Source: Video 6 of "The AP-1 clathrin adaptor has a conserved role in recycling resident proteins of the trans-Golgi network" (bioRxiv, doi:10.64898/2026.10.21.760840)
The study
The authors examine where AP-1 sits in cultured mammalian cells and what it does in membrane traffic, using knockouts, immunofluorescence and live imaging, with comparisons to yeast.

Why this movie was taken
It follows a test protein in wild-type human RPE-1 cells. The protein is luminal mScarlet (red) fused to the transmembrane domain and cytosolic tail of furin, with either the normal tail or a tail mutated in its AP-1 recognition signals. It was held in the ER, released with biotin, and allowed 10-15 min to collect in the Golgi; red signal outside the Golgi was then bleached. Filming began about 20 min after biotin. Frames are average projections of confocal z-stacks, one per minute; printed clock in min:s. The file probably shows two cells in succession, normal tail then mutant tail, with the clock restarting; this order is inferred from the companion movies. Scale bar probably 5 µm. A separate Golgi marker was used for measurement; only red is seen in the sampled frames.

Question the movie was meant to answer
What happens to the unbleached red signal over time, and does it differ between the two constructs?

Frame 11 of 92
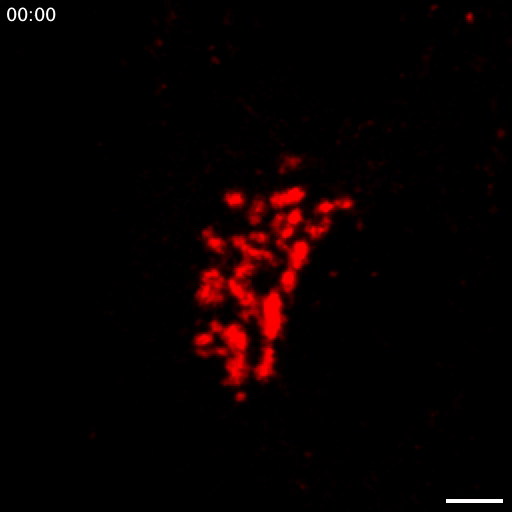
The Golgi of this RPE-1 cell has just received a synchronised wave of cargo, and almost all the fluorescent test protein is still inside it. The cargo carries mScarlet in the lumen, with furin's transmembrane segment and cytosolic tail. From other work, furin cycles between the trans-Golgi network, endosomes and the plasma membrane, and AP-1 helps return it to the trans-Golgi network [PMC11425283]. What AP-1 does in general has been disputed: it could load cargo into carriers leaving the Golgi, or return cargo that has moved on, so that it is kept in the Golgi region [PMC11194673]. Comparing normal and mutated tails tests this. If AP-1 drives export, the mutant should linger; if it retrieves or retains, the mutant should leave faster.

At 00:00, about 20 minutes after biotin, the cargo fills a cluster of short, thick elements and patches, as expected for pieces of a Golgi ribbon cut by the projection. The surrounding cytoplasm is nearly dark because the cargo there was bleached, so later peripheral signal should come mainly from the Golgi. The few faint outlying puncta could be residual unbleached cargo or the first carriers; one frame cannot say. The opening title card names this as the normal-tail furin construct in a wild-type cell.

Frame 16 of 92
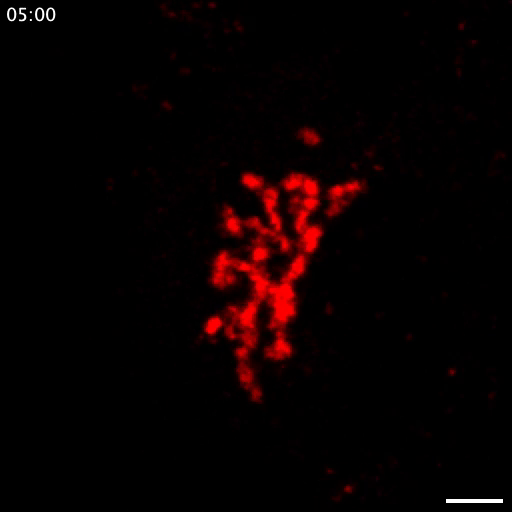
Over these five minutes the Golgi keeps most of its cargo while its ribbon slowly remodels. Neighbouring elements come to look more continuous, some thick patches give way to thinner strands, and a separate spot at the lower tip becomes part of a tapering strand by 04:00-05:00. This could be membrane joining, or ribbon pieces turning within the projection.

Some export has probably begun. Faint, thin processes reach out from the Golgi edge at 01:00 and 03:00 and are gone a minute later, which fits short-lived tubular carriers pulled along microtubules. Dim puncta in the cytoplasm change position from one frame to the next, too fast to track at one frame per minute, so their origin and direction are unknown. They do not visibly accumulate, so any departure is either small or balanced by return or by dilution beyond detection. The brightest Golgi elements may be saturated and could hide a modest loss. Slow net loss fits AP-1-dependent retention or retrieval, but means little without the other construct.

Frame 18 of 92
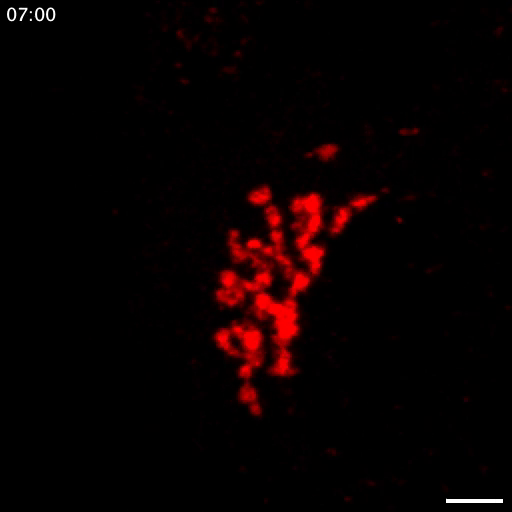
The Golgi is sending cargo into long, thin tubules, the clearest sign so far of a route out. At 06:00 a faint, beaded process roughly 8 µm long, if the bar is 5 µm, reaches from an element at the Golgi's edge into the cytoplasm, and a shorter one extends from the outlying Golgi piece. Both are gone a minute later, and the element at the base of the long one is now compact and rounded. Such straight, brief tubules are probably drawn along microtubules by motors, but whether this one broke off or retracted is unresolved at this interval. A carrier moving during the z-stack could also leave a beaded line. The short rod that appears in the cytoplasm at 07:00 may be a detached piece, though its origin was not seen.

Most cargo still stays in the Golgi, whose elements keep rearranging, and peripheral puncta have not clearly built up. So tubule formation does not by itself mean rapid net export, and it does not reveal AP-1's part.

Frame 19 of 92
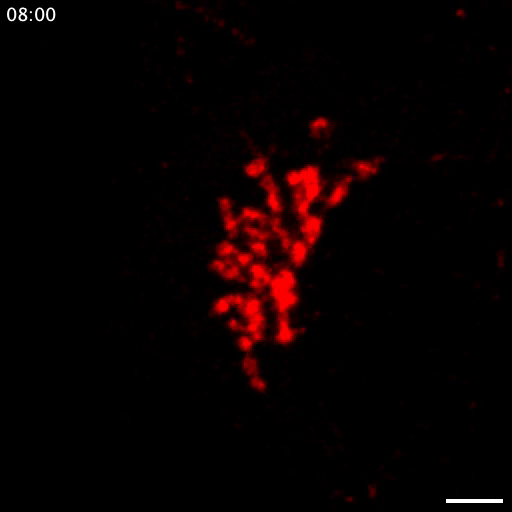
The Golgi still holds nearly all its cargo at 08:00, and the main changes are local reshaping and a few short extensions. All its elements, including the outlying piece, move about 2.5 µm in the same direction while roughly keeping their spacing. This is a shared displacement, from cell movement or a stage shift, and not Golgi pieces travelling on their own.

Allowing for that shift, a ring-like element near the lower end opens into a hook, and the outlying piece becomes a curved shape around a dimmer centre. The tapered element at the Golgi's edge turns irregular, with a ragged tip. These changes suggest flexible cisternal and tubular membranes, though tilting within the projection could contribute. A faint thin process above one upper element and a stub near the base could be new tubules.

The rod seen in the cytoplasm at 07:00 cannot be confidently matched to any present punctum, so its fate is unknown. Peripheral carriers remain sparse, giving no sign of faster net export.

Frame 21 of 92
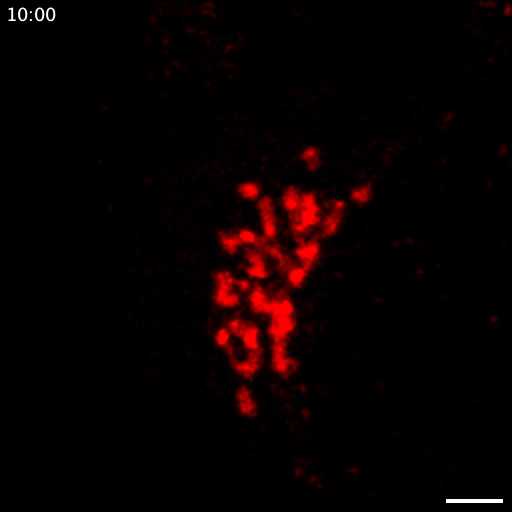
The Golgi keeps most of its cargo while neighbouring elements appear to join and part within a minute. The two elements at its outer edge, separated by a gap at 08:00, form one continuous arm at 09:00. By 10:00 the outer one is again a separate, compact body. The hook near the lower end closes back into a ring, and the tapering strand below becomes a short rod clearly apart from the rest. Such reversals suggest tubular bridges that form and break, though elements tilting within the projection, or bridges too thin to see, would look similar.

The thin process above the upper element is gone by 09:00, again with no visible sign of whether it detached. Dim puncta lie beyond the base at 10:00, and more appear at the far cell edge, but the whole Golgi has shifted about 2.5 µm together, which brings different cytoplasm into view. Some cargo may be in transit, but net export remains unproven.

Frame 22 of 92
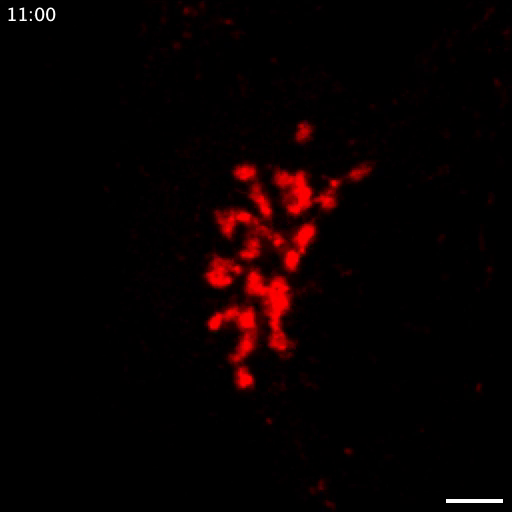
The Golgi keeps its cargo, and its outer arm now gives better evidence that thin membrane bridges link elements that look separate. At 10:00 the outermost body stood apart. By 11:00 it has stretched along the line toward its neighbour, and a faint, narrow strand with a small bead spans most of the gap, while the neighbour has shrunk to a compact base with a thin neck. A tubule drawn out or re-formed between the two would look like this, and cargo could pass along it, though membrane continuity is below what this resolution can prove.

At the lower end, the ring opens again into a hook as its outer side disappears, and the short rod beyond becomes rounder. The loop has now opened and closed repeatedly, which suggests a dim, flexible side that thins or tilts out of view rather than lasting fission.

The whole Golgi shifts together by about 2 µm again. Peripheral puncta remain sparse, but a very faint haze in the cytoplasm beside the Golgi is stronger than at the start, while the Golgi has lost only about 4% of its signal. Slow export may have begun.

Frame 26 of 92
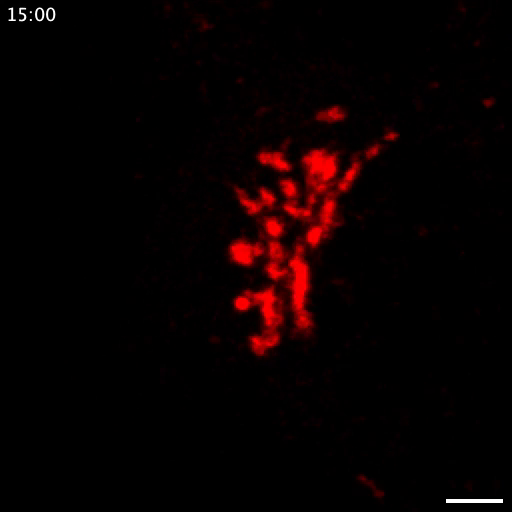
The Golgi keeps nearly all its cargo while one edge arm is drawn into a thinner, more tubular form. At 12:00 the outermost body still looks separate, but by 13:00 a nearly continuous strand links it to the Golgi. The strand then tapers and lengthens, and by 15:00 it is a straight row of three narrow segments about 7 µm long. Pulling along a microtubule would align and stretch it this way. Thin membrane may persist between the segments, so they need not be detached carriers.

Fine tubules remain brief: one about 5 µm long appears below the base at 13:00 and a beaded line extends from the side at 14:00, each visible in only one frame. A curved tubule about 3 µm long lies far out in the cytoplasm at 15:00. It fits a tubular carrier, but its origin and direction are unknown. Discrete puncta have not built up, yet a diffuse haze around the Golgi is now about two to three times its starting level while the Golgi has lost about 5% of its signal, so a little cargo is probably escaping. At the lower end, the separate rod seems to rejoin the strand by 12:00, while the hook's tip rounds into a ball on a thin neck, more reversible remodelling than export.

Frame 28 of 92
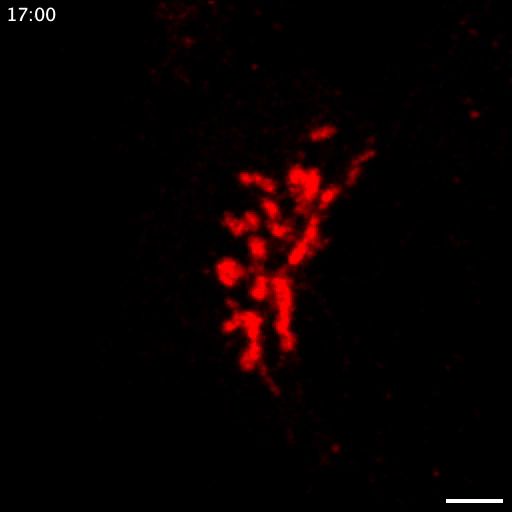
The Golgi is still sending out tubules, and several now appear along one path. At 16:00 a faint tubule about 4 µm long lies just beyond the base, in line with a short rod further out. That rod is probably the curved tubule seen at 15:00, which has barely moved relative to the Golgi. By 17:00 the rod is gone, and a process about 3 µm long extends from the lower tip in a similar direction, with a few puncta beyond. A shared microtubule track would explain this, but the sequence does not show whether the carriers are leaving or returning.

The stretched edge arm fills in at 16:00 while its tip forks. By 17:00 its outer part is a thin, bent rod with a clear gap from a compact base. It may have separated, though earlier gaps closed again. The ball at the lower end loses its round shape and becomes a short, irregular arm, so it did not bud off as a carrier.

Most cargo stays in the Golgi. The extra dim puncta at the far cell edge may owe something to the further shared shift of about 2 µm.

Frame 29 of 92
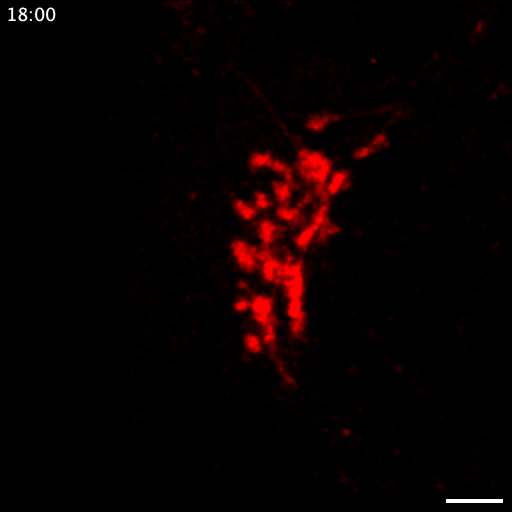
The Golgi now extends its longest tubule so far, and for the first time one of its tubules lasts into a second frame. At 18:00 a faint, straight process about 9 µm long runs from the large upper element toward the far cell edge, and a fainter beaded line of about 6 µm continues from the outlying piece. Both formed within a minute, a speed that fits motor-driven pulling along microtubules.

The process at the lower tip persists and is about 1 µm longer. The element at its base has divided into a strand leading into the tubule and a compact body beside it, so Golgi membrane may be feeding the tubule.

The outer rod of the edge arm is shorter and still apart from its base. Allowing for the shared shift of nearly 2 µm, it has hardly moved away, so it is not behaving like a departing carrier. More tubules suggest active exit attempts, yet most cargo remains and no detachment is seen.

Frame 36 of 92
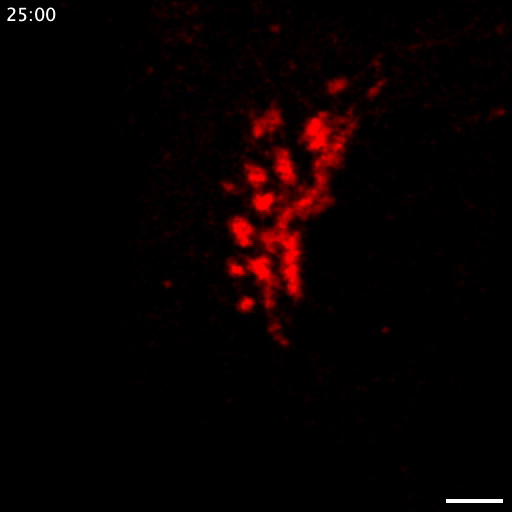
The Golgi is now losing cargo slowly. By 25:00 its signal has dropped by about 15% since 00:00, while a fine haze in the cytoplasm around it has risen about fourfold, and the dark area it curves around, probably the nucleus, stays dark. Bleaching cannot add peripheral signal, so slow export is the best explanation, though most cargo still sits in the Golgi.

The tubule at the lower tip is far more stable than earlier ones. It lengthens to roughly 8 µm by 21:00-22:00, breaks into segments at 23:00 with a faint spot further along its line, and is a beaded stub about 3-4 µm long by 25:00. Fission into carriers would explain this, but retraction or uneven thinning would also leave beads.

At the opposite edge, the arm's outer rod rounds up by 19:00 and then holds its place to within about 1 µm, so it is probably tethered. Beyond it, rods and beads line up toward the far cell edge at 20:00-21:00, along a path of roughly 15 µm, and the outlying piece draws out a process about 6 µm long at 24:00. Carriers sharing a microtubule track would look like this, but their direction is unresolved. The nearby compact pieces link into a strand that loosens into a dimmer, mesh-like band by 25:00, as if cargo were spreading through tubular membrane.

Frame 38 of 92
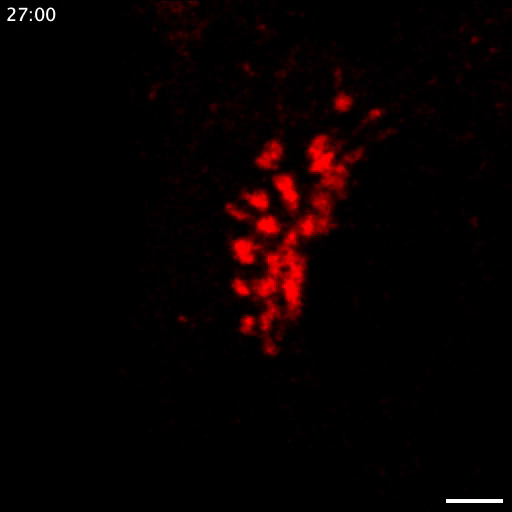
The Golgi draws back the lower-tip tubule, so that route now looks more like retraction than release. Relative to nearby elements, the beaded stub bends into a hook at 26:00 and by 27:00 is a short knob about 1 µm closer in, with no piece visible beyond it. Earlier fission is not excluded.

At the opposite end, thin processes a few micrometres long run roughly parallel outward from the edge band by 27:00. One leads to the small round body that has sat off this edge since 19:00, which fits a tethered piece of Golgi membrane, and the outlying piece carries a faint extension. Microtubule tracks probably align them, but direction of travel is unresolved. The mesh-like band gathers into patches, while lower strands enclose a small gap in both new frames, suggesting that cargo-bearing membrane is being redistributed.

A faint upper element is again compact and bright, so its dimming at 25:00 was probably local reshaping or focus. The Golgi as a whole does not recover: it holds about 84% of its starting signal, and the fine cytoplasmic haze persists, so slow net loss still stands.

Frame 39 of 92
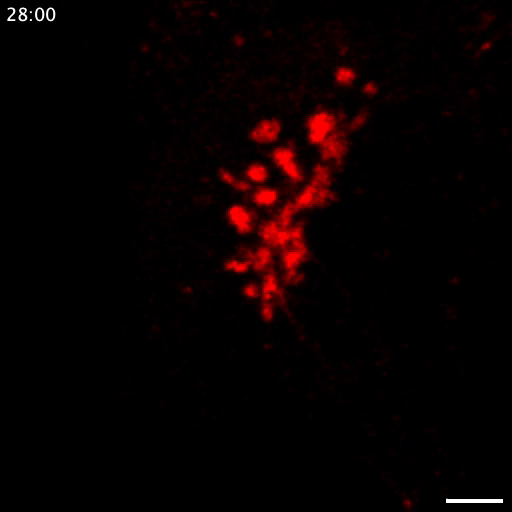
The Golgi puts out another tubule from its lower end, soon after the earlier one there drew back. By 28:00 a faint, thin process about 6 µm long runs from the lowest strands into the cytoplasm. A very dim trace and a brighter spot lie far beyond it in roughly the same direction. They could mark a much longer tubule or carriers on a shared microtubule track, but the signal is too weak to show continuity. This end of the Golgi seems to be a repeated site of tubulation.

At the opposite edge, the body that sat at the end of a process at 27:00 is now round, with no visible tail. Allowing for a shared shift of about 2.5 µm, it has moved less than 1 µm, as in every frame since 19:00, so the link has probably thinned beyond detection. Its fainter neighbour is gone.

Within the Golgi, the gap between lower strands is no longer visible and a strand links them to the edge band. Most cargo remains.

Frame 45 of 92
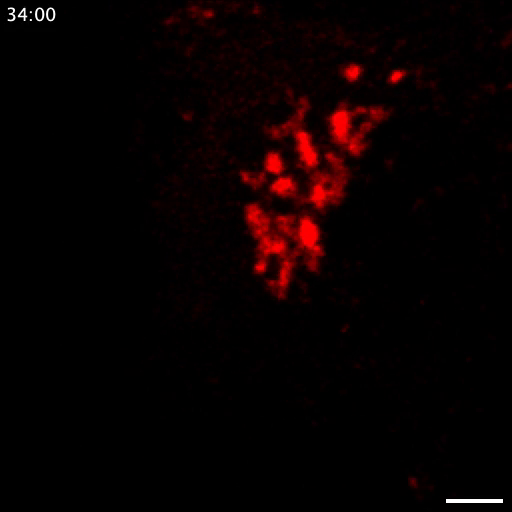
The Golgi keeps most of its cargo but leaks slowly: the haze in the cytoplasm around it is now about six to eight times its starting level, the Golgi is down by a little over 20%, and the probable nuclear area beside it stays dark. The normal tail therefore slows escape without preventing it.

The two outlying bodies beyond the upper edge behave like tethered membrane. Between 29:00 and 32:00 they stretch into roughly parallel threads, one with a beaded link back toward the Golgi, then round up again by 34:00. The one that lost its visible tail at 28:00 is still within about 1 µm of where it was relative to the Golgi, so it is probably connected, or held close, and is not a departing carrier.

On the inner side, a compact element thins into a branched strand by 34:00, and another spreads into the lower network from 33:00. Nearby membrane opens around small gaps, which fits cargo redistributing, though tilting could contribute. The lower tubule is gone, while a thin process about 4 µm long appears at the side by 32:00 and does not last.

A brighter cluster of puncta at the far cell edge by 34:00 could hold exported cargo, but its source was not seen.

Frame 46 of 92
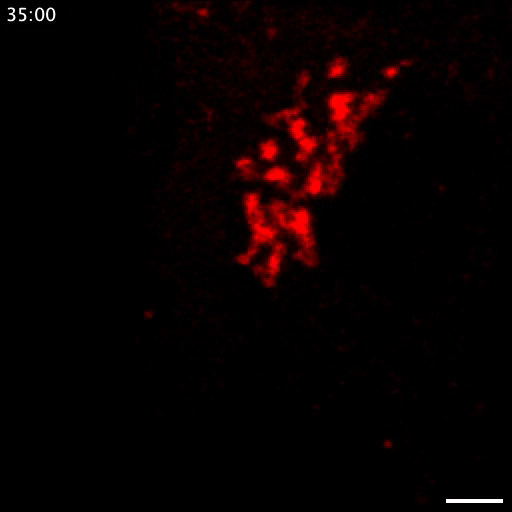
The Golgi keeps most of its cargo and continues to turn compact elements into connected strands. At 35:00 a solid inner rod has become a kinked chain of smaller swellings, and the compact element at the lower side has spread toward its neighbours. Cargo moving into adjoining tubular membrane would explain both, although tilting could contribute. Two edges also extend slightly: a lower spot becomes the tip of an arm about 1 µm farther out, and a faint neck carries a dim knob at the upper edge.

After allowing for a shared shift of just over 1 µm, the two outlying bodies lie about 1 µm closer to the nearest large element. This further supports tethering or recapture, not departure.

Isolated puncta change places across the cytoplasm but cannot be paired between frames, and the far-edge cluster is less evident, partly because the shift carries it toward the image boundary. The diffuse haze persists and is the better sign of exported cargo, probably spread thinly over small carriers, endosomes or cell surface.

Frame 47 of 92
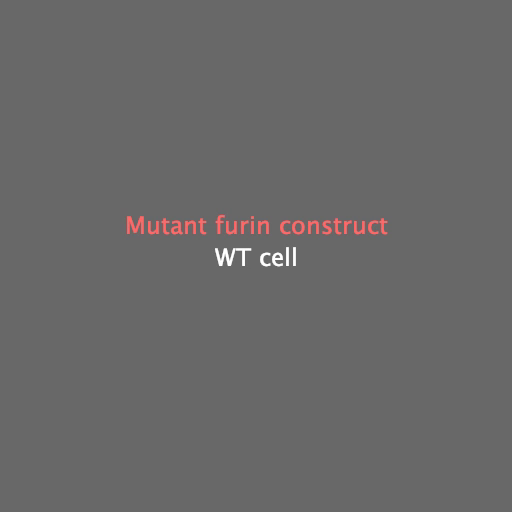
The movie now moves to a second wild-type cell, and the title card says its cargo carries the mutant furin tail. The first cell, with the normal tail, lost only about a fifth to a quarter of its Golgi signal in 35 minutes, despite repeated tubule formation and remodelling, while a fine haze built up around it.

Both cells have AP-1, so the comparison asks what happens when the cargo can no longer be recognised properly, not when the adaptor is missing. If AP-1 mainly loads this cargo for export, the mutant should linger in the Golgi. If AP-1 retains it or brings it back, the mutant should drain away faster, perhaps through the same kinds of tubules. In other work, furin's tail also carries signals for transport from the surface to endosomes and a phosphorylated acidic cluster that binds PACS-1 [PMC11425283], so a change in peripheral signal need not reflect AP-1 alone. No mutant cargo is visible yet.

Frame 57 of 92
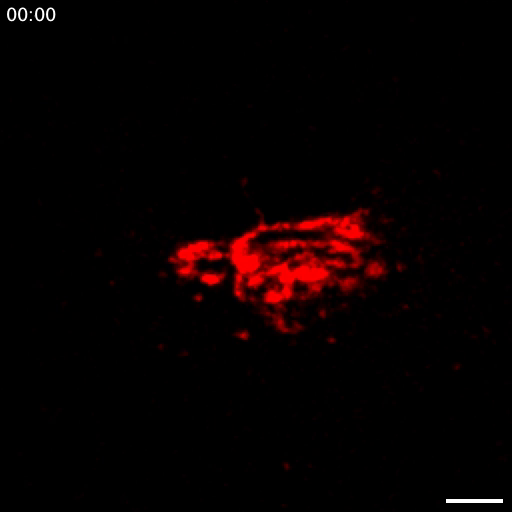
The Golgi of this second cell starts out loaded with mutant cargo, so the altered tail has not prevented the protein from leaving the ER and collecting there. That fits a role for tail recognition later in the route. The cargo fills a compact ribbon about 18 µm across, if the bar is 5 µm, with long parallel strands, thick patches and a looped side lobe, while the cytoplasm is nearly dark after bleaching.

A faint, beaded process about 4 µm long already rises from the upper edge and ends in a dim spot. It resembles the normal-tail cell's brief tubules, suggesting that the mutant cargo can enter such tubules too, though detachment cannot be judged from one frame. Puncta near the Golgi could be early carriers, unbleached residue or small Golgi pieces.

Expression and saturation may differ between cells, so the fair test is how fast each Golgi loses cargo relative to its own start.

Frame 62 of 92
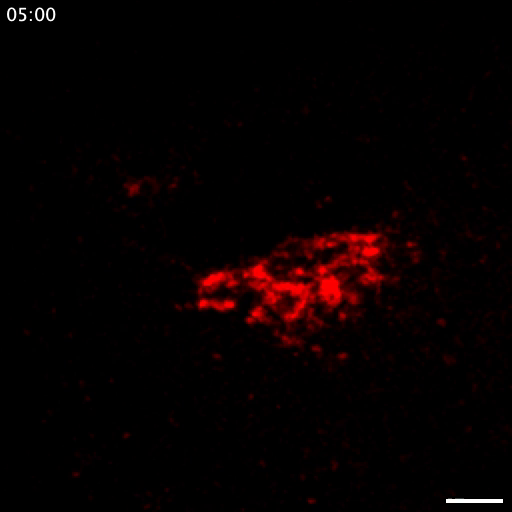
The Golgi appears to be losing mutant cargo within five minutes, a faster change than the normal-tail cell showed over the same period. Its thick patches thin into an open meshwork, and the long upper strand weakens most clearly by 05:00. Meanwhile faint puncta and fine speckle become more widespread in the cytoplasm. Bleaching alone would not add peripheral signal, so export probably contributes, although focus or display scaling could exaggerate both changes. This favours AP-1-dependent retention or retrieval over AP-1-driven export.

The upper process is gone at 01:00, but a spot remains near its former tip, and separate puncta lie beyond that edge in later frames. This edge may be releasing carriers, though none can be followed from tubule to cytoplasm.

A faint patch appears far from the Golgi at 04:00 and lies about 7 µm nearer by 05:00, after allowing for the shared shift. If it is the same structure, it moved separately from the Golgi; its identity is unclear. Much cargo still remains in the Golgi.

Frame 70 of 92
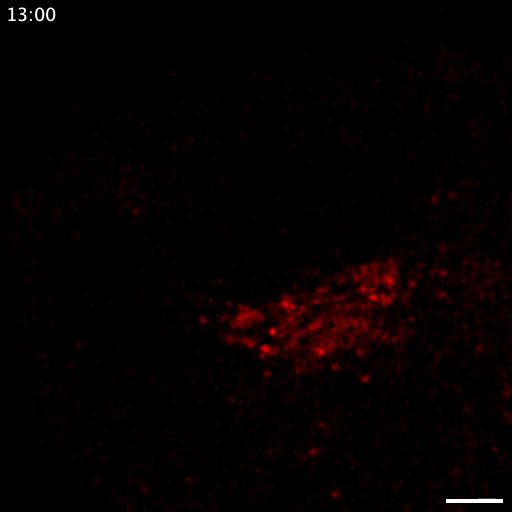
The Golgi is draining mutant cargo while its ribbon stays in place. Export looks steady rather than a single burst: the ribbon is still strong at 06:00, clearly weaker by 08:00, and by 13:00 a dim speckled mesh of nearly the same outline with about 40% of its starting signal and a few compact spots standing out. The cytoplasm gains fine speckle and puncta, already dense beyond the Golgi's outer end by 07:00, then through the rest of the cell, leaving a dark oval beside the Golgi that is probably the nucleus. The speckle could be carriers, endosomes or cell-surface membrane. This peripheral gain, with spots still crisp, makes bleaching or defocus alone unlikely. The normal-tail Golgi had lost only about 5% by this time, which strengthens the case that tail recognition, probably by AP-1, retains or returns cargo.

No long tubule accompanies the loss, so cargo probably leaves in carriers too small, dim or brief to catch each minute. One spot below the Golgi keeps roughly its distance, more like a tethered piece than a departing carrier. The distant patch fades to faint speckle by 08:00 but stays in about the same place, near one end of the dark oval, so it may be a fold of cell surface.

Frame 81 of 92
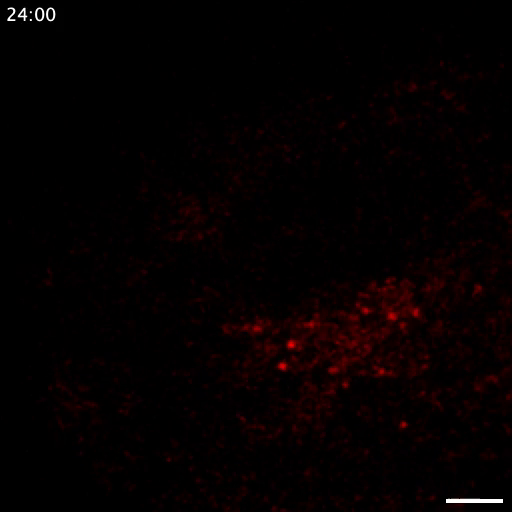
The Golgi continues to lose mutant cargo, with most of the drop by about 18:00, when roughly 30% is left, and slower fading after that, as expected if departure falls with the amount left. By 24:00 the dim mesh of 13:00 is a weak speckled area of roughly the same outline, although that frame is dimmer everywhere than its neighbours. The cargo has gone while the organelle stays in place. Fine speckle spreads more widely through the cytoplasm and toward the cell edges. Cargo thinly spread over the plasma membrane and endosomes would look like this, although bleaching may add to the fading.

Some compact spots outlast the mesh. Two at the lower inner edge stay about 1.2-1.4 µm apart for most of this period, then separate to about 2 µm by 24:00. Another in the outer half is bright and stationary from 15:00 to 19:00. They are too long-lived for freshly departing carriers, and could be nearby endosomes or slow-draining Golgi domains.

The distant speckled patch brightens again around 21:00-23:00 at the end of the dark oval, and may be a fold of cell surface.

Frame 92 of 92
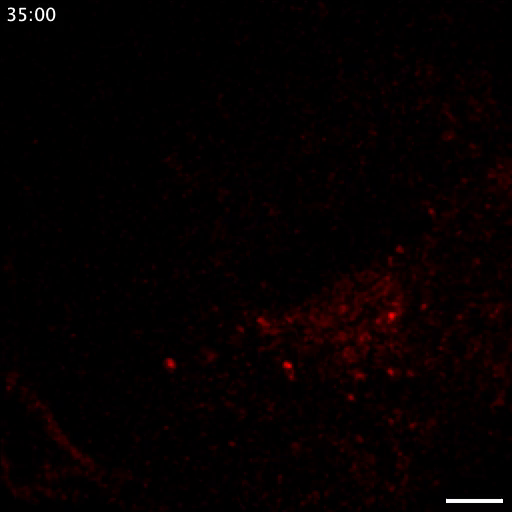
The Golgi has nearly finished releasing its mutant cargo: the dim mesh keeps its outline, fades only slightly between 24:00 and 35:00, and ends with roughly a fifth of its starting signal. The residue could be slow-leaving cargo or some returning from endosomes.

The long-lived spots now look more like mobile endosomes. The pair at the lower inner edge drifts to almost 3 µm apart by 28:00, overlaps as one brighter body at 31:00, and is two again at 32:00, so the merger was probably overlap or brief contact. At 33:00 a bright spot lies about 6 µm farther out while another stays beside the Golgi. The outer one is a further 4-5 µm away at 34:00, then shifts by less than 2 µm by 35:00. This is perhaps one of the pair moving in runs along a microtubule, though identity is uncertain at this interval.

A thin curved line appears at the field margin from about 29:00, comes and goes, and reaches furthest inward by 35:00. It is probably a ruffle or cell edge carrying surface cargo, possibly a neighbour's. The distant patch disperses by about 33:00, also compatible with a surface fold.

At the same clock time, the normal-tail Golgi kept about three-quarters or more of its signal. These two cells favour tail-dependent retention or retrieval, probably through AP-1, over AP-1-driven export, but cannot separate retention from return.

